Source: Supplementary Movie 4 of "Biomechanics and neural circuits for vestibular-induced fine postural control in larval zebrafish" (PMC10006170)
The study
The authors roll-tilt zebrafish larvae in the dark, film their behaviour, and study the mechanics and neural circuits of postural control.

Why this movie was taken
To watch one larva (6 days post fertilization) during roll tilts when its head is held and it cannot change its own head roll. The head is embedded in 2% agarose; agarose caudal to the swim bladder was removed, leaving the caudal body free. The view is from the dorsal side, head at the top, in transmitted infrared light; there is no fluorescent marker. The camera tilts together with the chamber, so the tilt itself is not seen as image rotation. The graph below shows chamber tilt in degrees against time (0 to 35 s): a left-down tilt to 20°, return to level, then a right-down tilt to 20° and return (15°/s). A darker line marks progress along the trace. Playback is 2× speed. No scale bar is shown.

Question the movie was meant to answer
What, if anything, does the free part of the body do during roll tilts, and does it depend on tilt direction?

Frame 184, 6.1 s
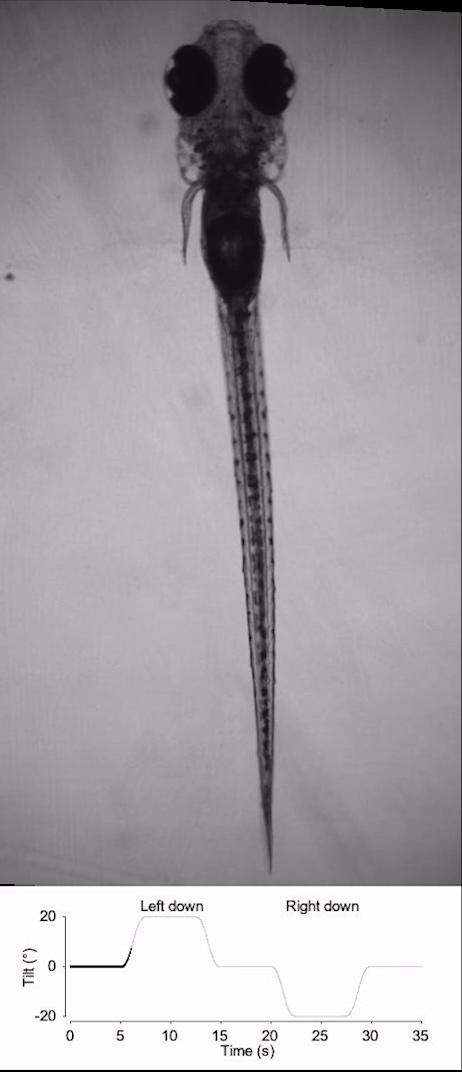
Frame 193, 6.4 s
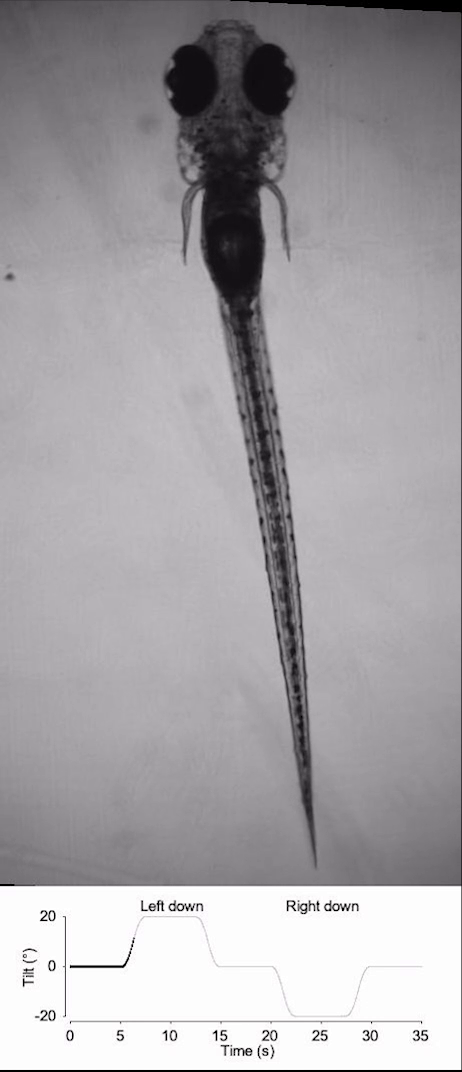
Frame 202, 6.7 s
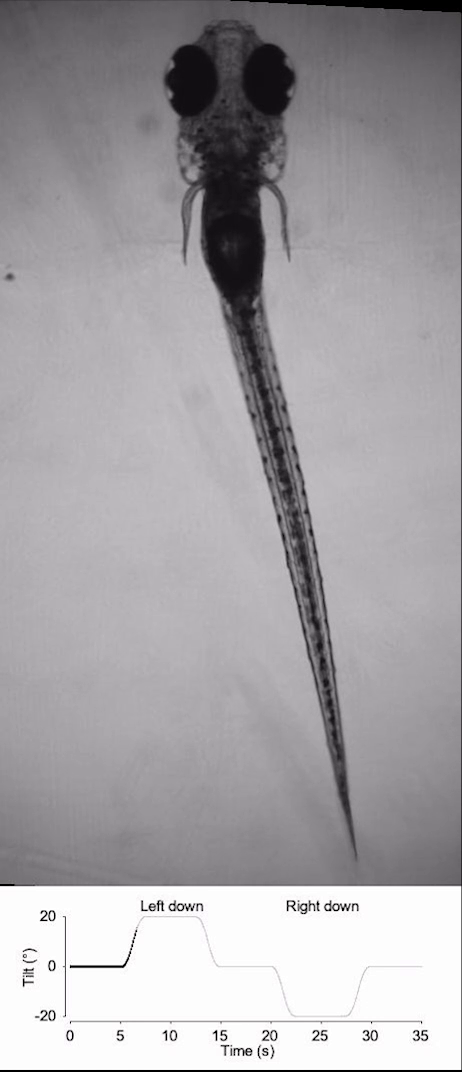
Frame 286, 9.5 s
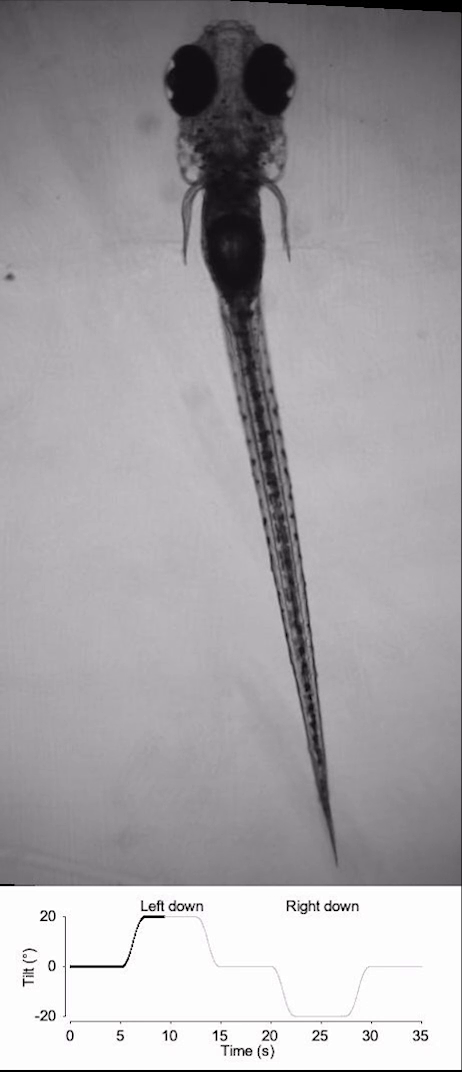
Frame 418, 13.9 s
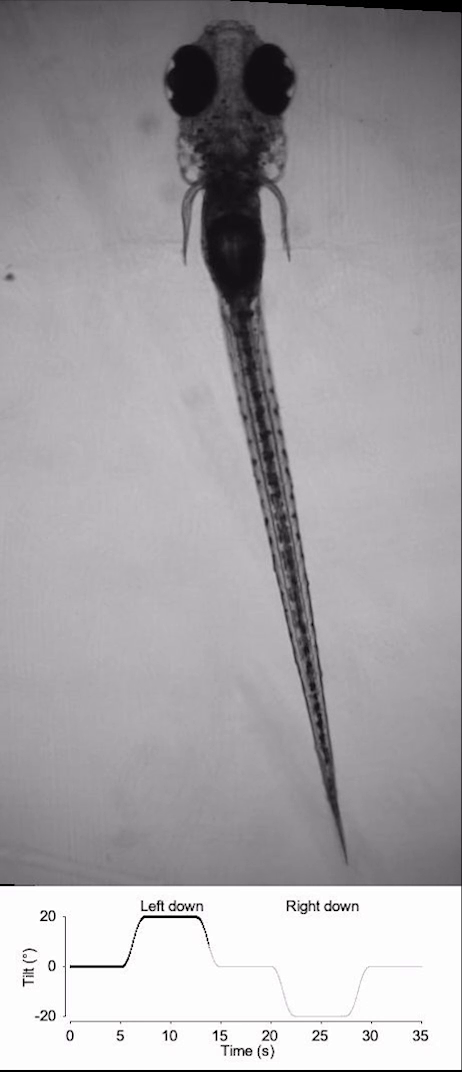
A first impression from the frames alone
Flexion is concentrated just behind the swim bladder on both sides. Frames: at 6.4-8.0 s and 22.0-24.0 s the direction of the body changes mainly just behind the bladder, and the rest swings over nearly straight. Inference: a restricted set of rostral trunk muscle may be recruited. Bending there would shift body mass relative to the buoyant bladder, so that gravity and buoyancy no longer line up and produce a righting torque without swimming. The agarose edge crosses the body at the bladder, so the hinge could instead be set by the mounting.

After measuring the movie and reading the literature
Tilted fish larvae bend at the swim bladder
When this larval zebrafish is rolled to one side it bends its body toward the raised ear, mostly beside and just behind the swim bladder; the source paper already reports this bend and explains it as a righting reflex.

The first reader said that during roll tilts a head-held larva bends mainly just behind the swim bladder and the rest swings over nearly straight. In 2 of 2 tilts of this one fish, the pixels agree. I outlined the body in every kept frame and compared its direction with rest, where noise is under 0.3 degrees. At the left-down peak (frame 225) the body has turned 13.7 degrees by the bladder's caudal end and 19 degrees shortly behind it. In the right-down tilt (frame 691) it turns the other way, more gradually, by up to 13.5 degrees. Row-band matching puts the break at y=276 and y=292, with the bladder ending near y=290. It is a short bending zone, about 18% of body length, and the tail behind it is slightly curved, not perfectly straight.

The bend goes toward the raised ear and part of it, about 10 degrees left-down and 6 right-down, lasts through the hold. That argues against sag or inertia.

Mounting was the serious rival, because the agarose edge crosses the bladder. The edge was never moved, so a small effect on exact position is untested. But unembedded larvae also break near the bladder, in 3 of 3 measured movies: y=261 in the deflated larva, y=229-237 in methylcellulose, and, roughly, an intact larva seen obliquely. A fourth shows it only by eye. In methylcellulose the tail returns to its resting direction, so there the rest does not swing over straight.

The movie cannot show muscles or torque. The authors' other experiments do the work. Middle and caudal slow posterior hypaxial segments, which lie beside and behind the bladder, light up on the ear-up side. Removing the slow fibres cuts the bend about threefold. Ablating tangential neurons impairs it and activating them evokes it without any tilt. Deflated larvae bend but mostly do not right themselves. Residual bends after nMLF or muscle ablation leave room for other contributors, and the mass-volume offset is modelled, not measured, in what I read.

All this is the paper's main claim. Its abstract names the bend near the swim bladder, the buoyancy torque and the muscle, and Figure 1f shows this trial with the agarose edge drawn. Otolith-driven tail deflection was known in 2017. I found no curvature profile in print, since the authors' two-line angle assumes the vertex, but one trial per direction in one fish gives it little weight. The finding is real, correctly understood, and already published here.

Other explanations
1. Mounting sets the hinge (about 3% as the main cause). For: the agarose edge crosses the bladder at about y=247 and holds everything rostral to it; the breakpoint in methylcellulose lies slightly more rostral (inside the bladder region) than in the embedded fish. The edge was not moved, so a modest effect on exact position is untested. Against: unembedded fish break at or near the bladder too, 3 of 3 measured.
2. Passive sag or inertia (under 1%). Sag should carry a denser-than-water tail ear-down (established knowledge); it goes ear-up. Inertia would not last the hold. TAN photoactivation gives the bend with no tilt. Drag can explain the trailing caudal curvature.
3. Oblique view or tracking artefact (under 1% for this movie). The head is fixed and two methods agree. In free fish roll relative to the camera does affect small angles.
4. Bending is uniform or spread along the body, with trunk muscle sharing the work (about 2% as the main account). For: gradual growth to y=450 in right-down, and to about y=430-480 in the deflated fish (5.5 deg at y=480). Against: most of the turn is complete by y=333 in the ten sampled frames, and PHM ablation removes most of it.

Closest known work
Nearest: PMC10006170 (source, opened) - same trial, bend, site, muscle and buoyancy explanation; what is left is only a position-resolved bend profile. PMC5606998 (opened) - otolith trapping in 6 dpf larvae freed of agarose up to the swim bladder gives graded contralateral tail deflection, nMLF suggested as relay; fictive stimulus, and in the passages read no bend mapping or righting mechanism. Thiele, Donovan and Baier 2014 (Neuron; not opened, described) - nMLF activation gives ipsilateral tail deflection with evidence for posterior hypaxial muscles.

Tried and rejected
A temporal-percentile background failed because the fish contaminated it; a fitted smooth background replaced it. Outline rows above y=260 merge with a pectoral fin and were dropped. A darkness-run midline tracker failed near the bladder and chamber wall in the other movies; row-band matching replaced it.

Results against a simple reading: a two-line fit describes Movie 3 poorly (residual 1.05-1.56 px) because the caudal body returns to about its resting direction beyond y=580 (-0.3 to 0 deg), as expected from viscous drag, so 'the rest swings over straight' does not hold there. Movie 5's head estimates are noisy (-2.3 to -6.8 deg, with a mismatch near y=110) and its caudal angle dips to about 2 deg at y=530. Movie 1 is distorted by roll relative to the camera; it supports only sign and rough place. Movie 2 was not measured.

